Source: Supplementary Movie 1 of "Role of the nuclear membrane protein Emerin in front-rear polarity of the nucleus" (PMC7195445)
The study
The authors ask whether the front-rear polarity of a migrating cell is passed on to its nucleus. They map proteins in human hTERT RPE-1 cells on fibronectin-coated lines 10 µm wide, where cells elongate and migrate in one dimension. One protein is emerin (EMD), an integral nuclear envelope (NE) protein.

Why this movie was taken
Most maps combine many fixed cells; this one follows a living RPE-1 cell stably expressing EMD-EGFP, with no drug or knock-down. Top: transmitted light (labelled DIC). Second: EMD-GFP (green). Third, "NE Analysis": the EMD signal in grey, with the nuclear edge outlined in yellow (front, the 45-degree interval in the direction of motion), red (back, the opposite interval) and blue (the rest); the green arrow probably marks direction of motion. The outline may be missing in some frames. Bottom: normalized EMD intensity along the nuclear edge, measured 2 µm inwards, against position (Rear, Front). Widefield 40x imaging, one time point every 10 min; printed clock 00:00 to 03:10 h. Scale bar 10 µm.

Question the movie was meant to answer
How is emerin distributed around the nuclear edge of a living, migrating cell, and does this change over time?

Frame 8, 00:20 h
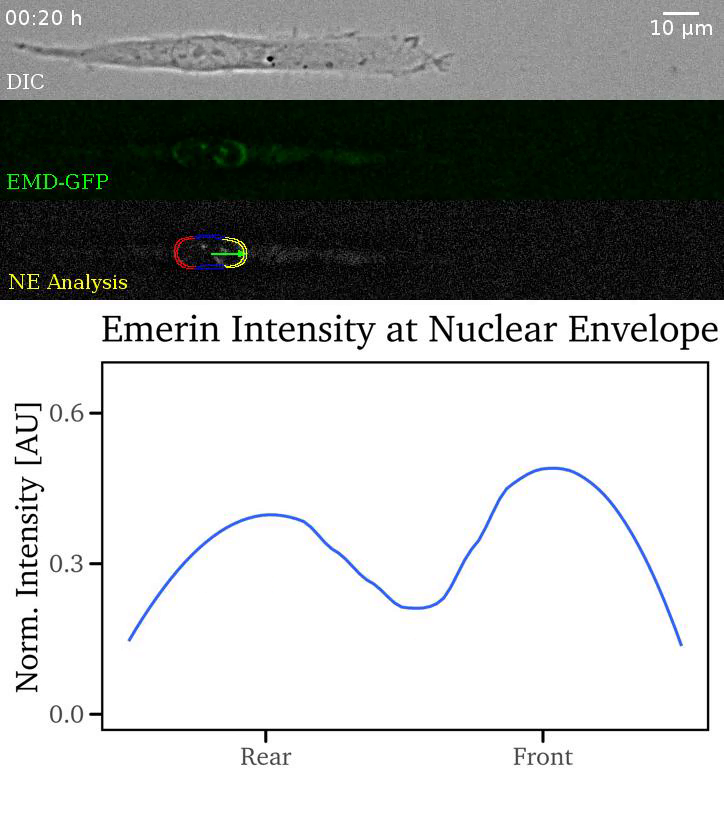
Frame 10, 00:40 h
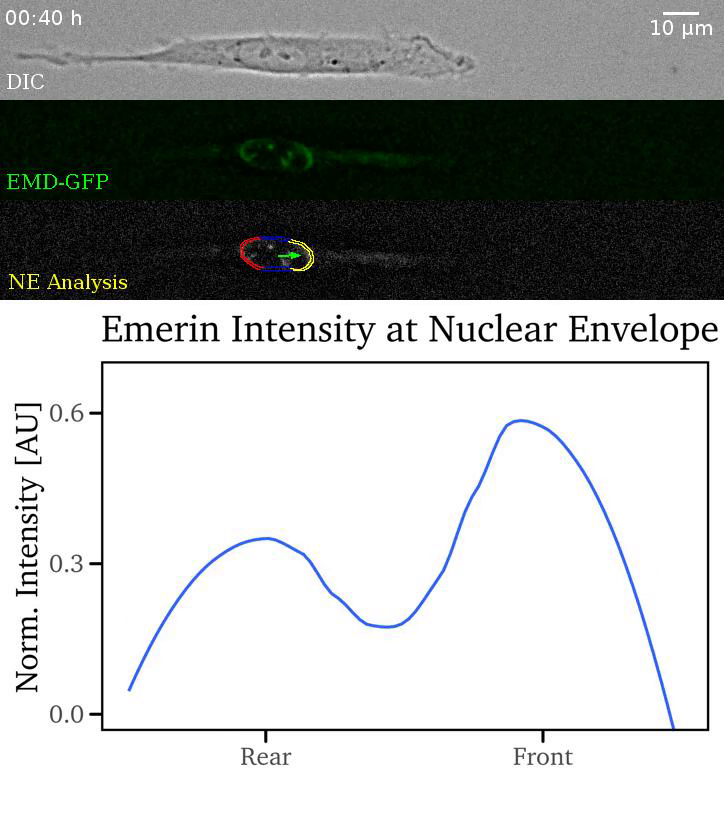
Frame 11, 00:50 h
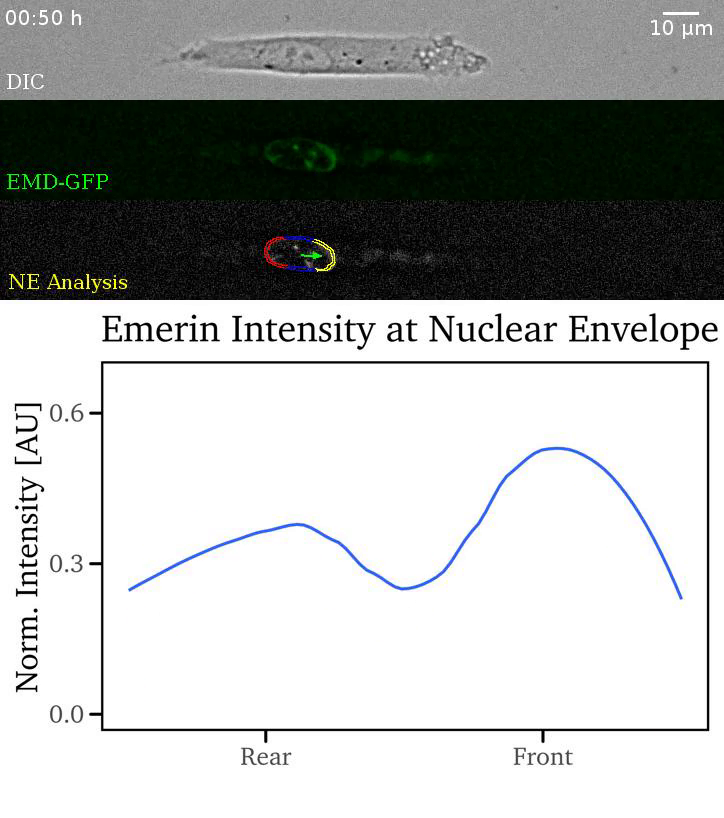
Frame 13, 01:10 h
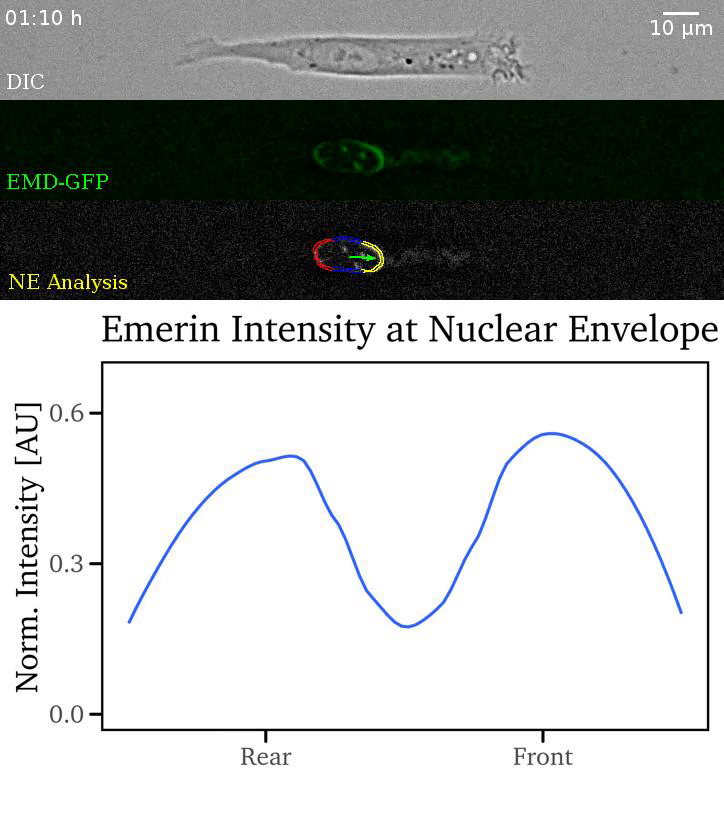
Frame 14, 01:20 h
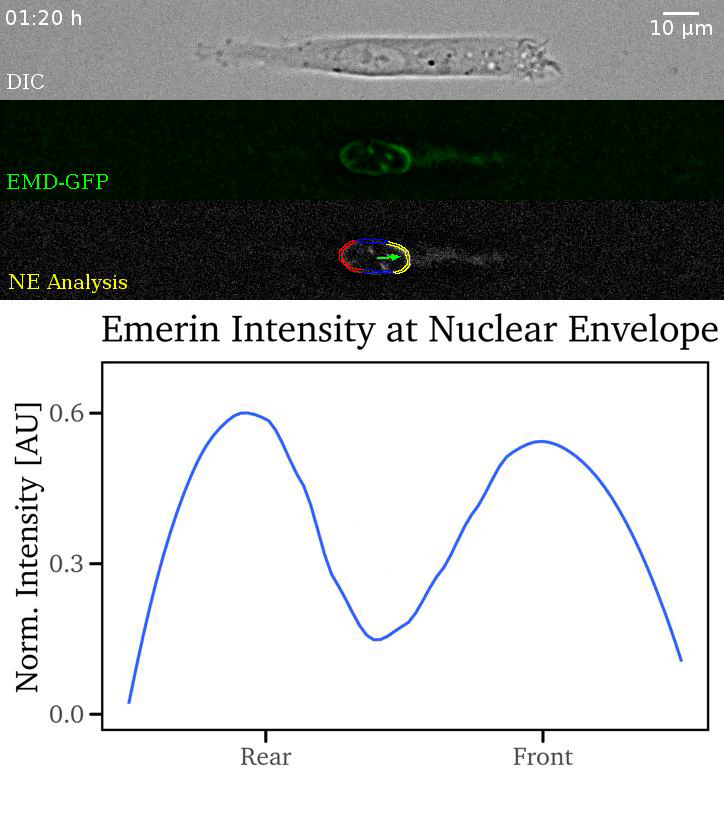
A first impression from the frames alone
Front bias is lost mainly because the rear rim gains emerin when the nucleus is carried forward fast. Seen: the poles become equal at 00:30 (nucleus moved about 10 µm), 01:40 (about 15 µm) and 03:10 (about 14 µm). The rear rises each time, while the front is nearly unchanged at 01:40 and 03:10 and dims only at 00:30. In my readings, rear emerin and nuclear step had a rank correlation of about 0.73 over 19 intervals, and the front showed none. The bias returned in 10-20 min after the losses that could be followed. Inference: the front level may be the steadier one, with the rear responding to compression of envelope or ER, or to fast emerin redistribution. 03:10 shows this without nuclear shortening or tilt, so shape alone is a weak explanation. The pattern was found afterwards in one cell; focus, height and folding could mimic it.

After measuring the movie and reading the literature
Nuclear rear often brightens when nucleus surges forward
In one crawling human cell, the membrane protein emerin is usually brighter at the front of the nucleus, but in three of the four 10-minute intervals when the nucleus moved 10 µm or more its rear brightened until both ends matched; whether emerin itself moved, or the nucleus only changed height, tilt or focus, is untested.

First, what could not be tested: there is one cell, one fluorescent marker and no z-stack. The cause of this finding is therefore open.

What is seen holds. Emerin is normally about twice as bright at the leading pole of this nucleus. After three of the four steps of 10 µm or more (00:30, 01:40, 03:10) the poles became equal. The rear pole rose each time, x1.50, x1.70 and x1.34, and the raw front fell clearly only at 00:30. Over 19 intervals rear change follows the step made in the same 10 minutes (rho 0.72; permutation p 0.00025), while front change does not (-0.12). Outline jitter and 27 sector choices keep it.

What speaks against it must be given equal room. The fourth fast step, 02:00, had no rear gain. Two of five near-equal frames followed slower steps. In one subset of 11 intervals the correlation is 0.15. And 'mainly the rear gains' depends on the yardstick: relative to the nuclear sum, the front falls in all three events as well, and at 01:40, relative to the side rims, the rear hardly changed (x1.06) while the front fell (x0.63).

The three events also look different. At 01:40 the nucleus shortened and brightened almost everywhere, then reversed within 10 minutes, which suggests geometry. At 00:30 internal detail sharpened in the rear half and softened in the front half, which suggests tilt. At 03:10 internal detail, length and in-plane tilt did not change, yet the rear pole brightened. I judge geometry the most likely cause overall (about 50%), with real redistribution and membrane pile-up behind it. Tail recoil alone fails: at 00:50 the tail shortened by about 45 µm while the rear dimmed. Cell length ratio, standing in for the paper's ER-length model, does not track the swings.

The paper does not report this link in the text and figures I opened. Fig. 4a shows five profiles; in review the authors call the fluctuations interesting.

One by-product matters to readers of the movie. The plotted curves match the images four frames earlier (mean residual correlation 0.70; 0 of 5,000 shuffles reach it), so each curve seems to belong to the cell 40 minutes before. At 01:40 and 02:10 a near-zero next step also turns the front and rear sectors sideways. The re-registered curves support the loss at 00:30-00:40, but do not themselves show a significant step link.

Decisive test: confocal stacks every few seconds of emerin with a second envelope marker in many cells, asking whether the emerin/marker ratio at the rear rises with nuclear step.

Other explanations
A. Real, rapid emerin redistribution between poles or from the ER (about 20%). For: 03:10 resists simple geometry; front cytoplasmic emerin tends to fall when steps are large (rho -0.51, a check, but cut by the image edge late in the movie). Against: the nuclear sum is not conserved; no second marker; no rear gain at 02:00.

B. ER pile-up or membrane folding behind an advancing nucleus (about 20%). For: bright material just behind the nucleus at 03:10 and a gap ahead of it at 00:30 (by eye). Against: total rear cytoplasmic emerin change is unrelated to step (rho -0.09).

C. Tail recoil as the driver. For: tail end jumps forward at 01:40 and 03:10 (positions read by hand). Against: tail shortened about 45 µm at 00:50 while the rear rim fell x0.62; overall rho 0.16, p 0.54.

D. The paper's ER-length model acting in real time. Against: rear/front length ratio vs rear/front rim ratio rho -0.18, n 12; the model neglects emerin diffusion in the envelope, so 10-min swings are not expected (inference). Caveat: cell length was used as a stand-in for ER length.

E. Chance, given a pattern chosen afterwards in one cell (about 10%). For: the subset rho of 0.15. Against: permutation p 0.00025, although that p does not correct for choosing the pattern after looking. Segmentation noise is unlikely.

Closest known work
Nearest, opened: PMC7195445 (the source): same cell, frontal emerin bias, and unexplained fluctuation in time noted in review. What is left as new: in this one cell the rear-pole signal changes with the nuclear step of the same 10 min.
PMC8730821 (opened, keyword passages only): perspective that the nucleus is shaped by viscous stress from moving cell boundaries (abstract); relevant to the geometry reading; no emerin pole signal in what I read.
PMC12868199 (opened, keyword passages): emerin not needed for the perinuclear actin rim; cites emerin supporting perinuclear actin under strain; no front/rear emerin dynamics in those passages.
PMC12393879 (abstract only): C-terminal GFP tagging alters emerin localisation; a caution if the tag here is C-terminal (not checked).
PMC6952994 (abstract only): emerin and micropatterned cell shape.
The 10 searches cover titles and abstracts of open papers only.

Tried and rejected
Tail retraction as driver (rho 0.16) and rear/front cell length ratio (-0.18), a check. Next or previous step as predictor (-0.10, 0.07), a check. Pure global brightening: partial correlation stays 0.58, a check. Focus or tilt judged from internal detail: fits 00:30, not 03:10, a check. Regression to the mean: partial rank correlation with step 0.51 after previous level, a check. Plotted curves at face value: rear change rho 0.18 with step, rejected because the curves are out of register; a first test with pole ratios alone gave only a weak hint of this lag (rho 0.58, p 0.02, one of nine lags). Duplicate frames: 6-25 all differ, 1-5 are a title card, a check. Saturation: nuclear green maximum 163, a check.

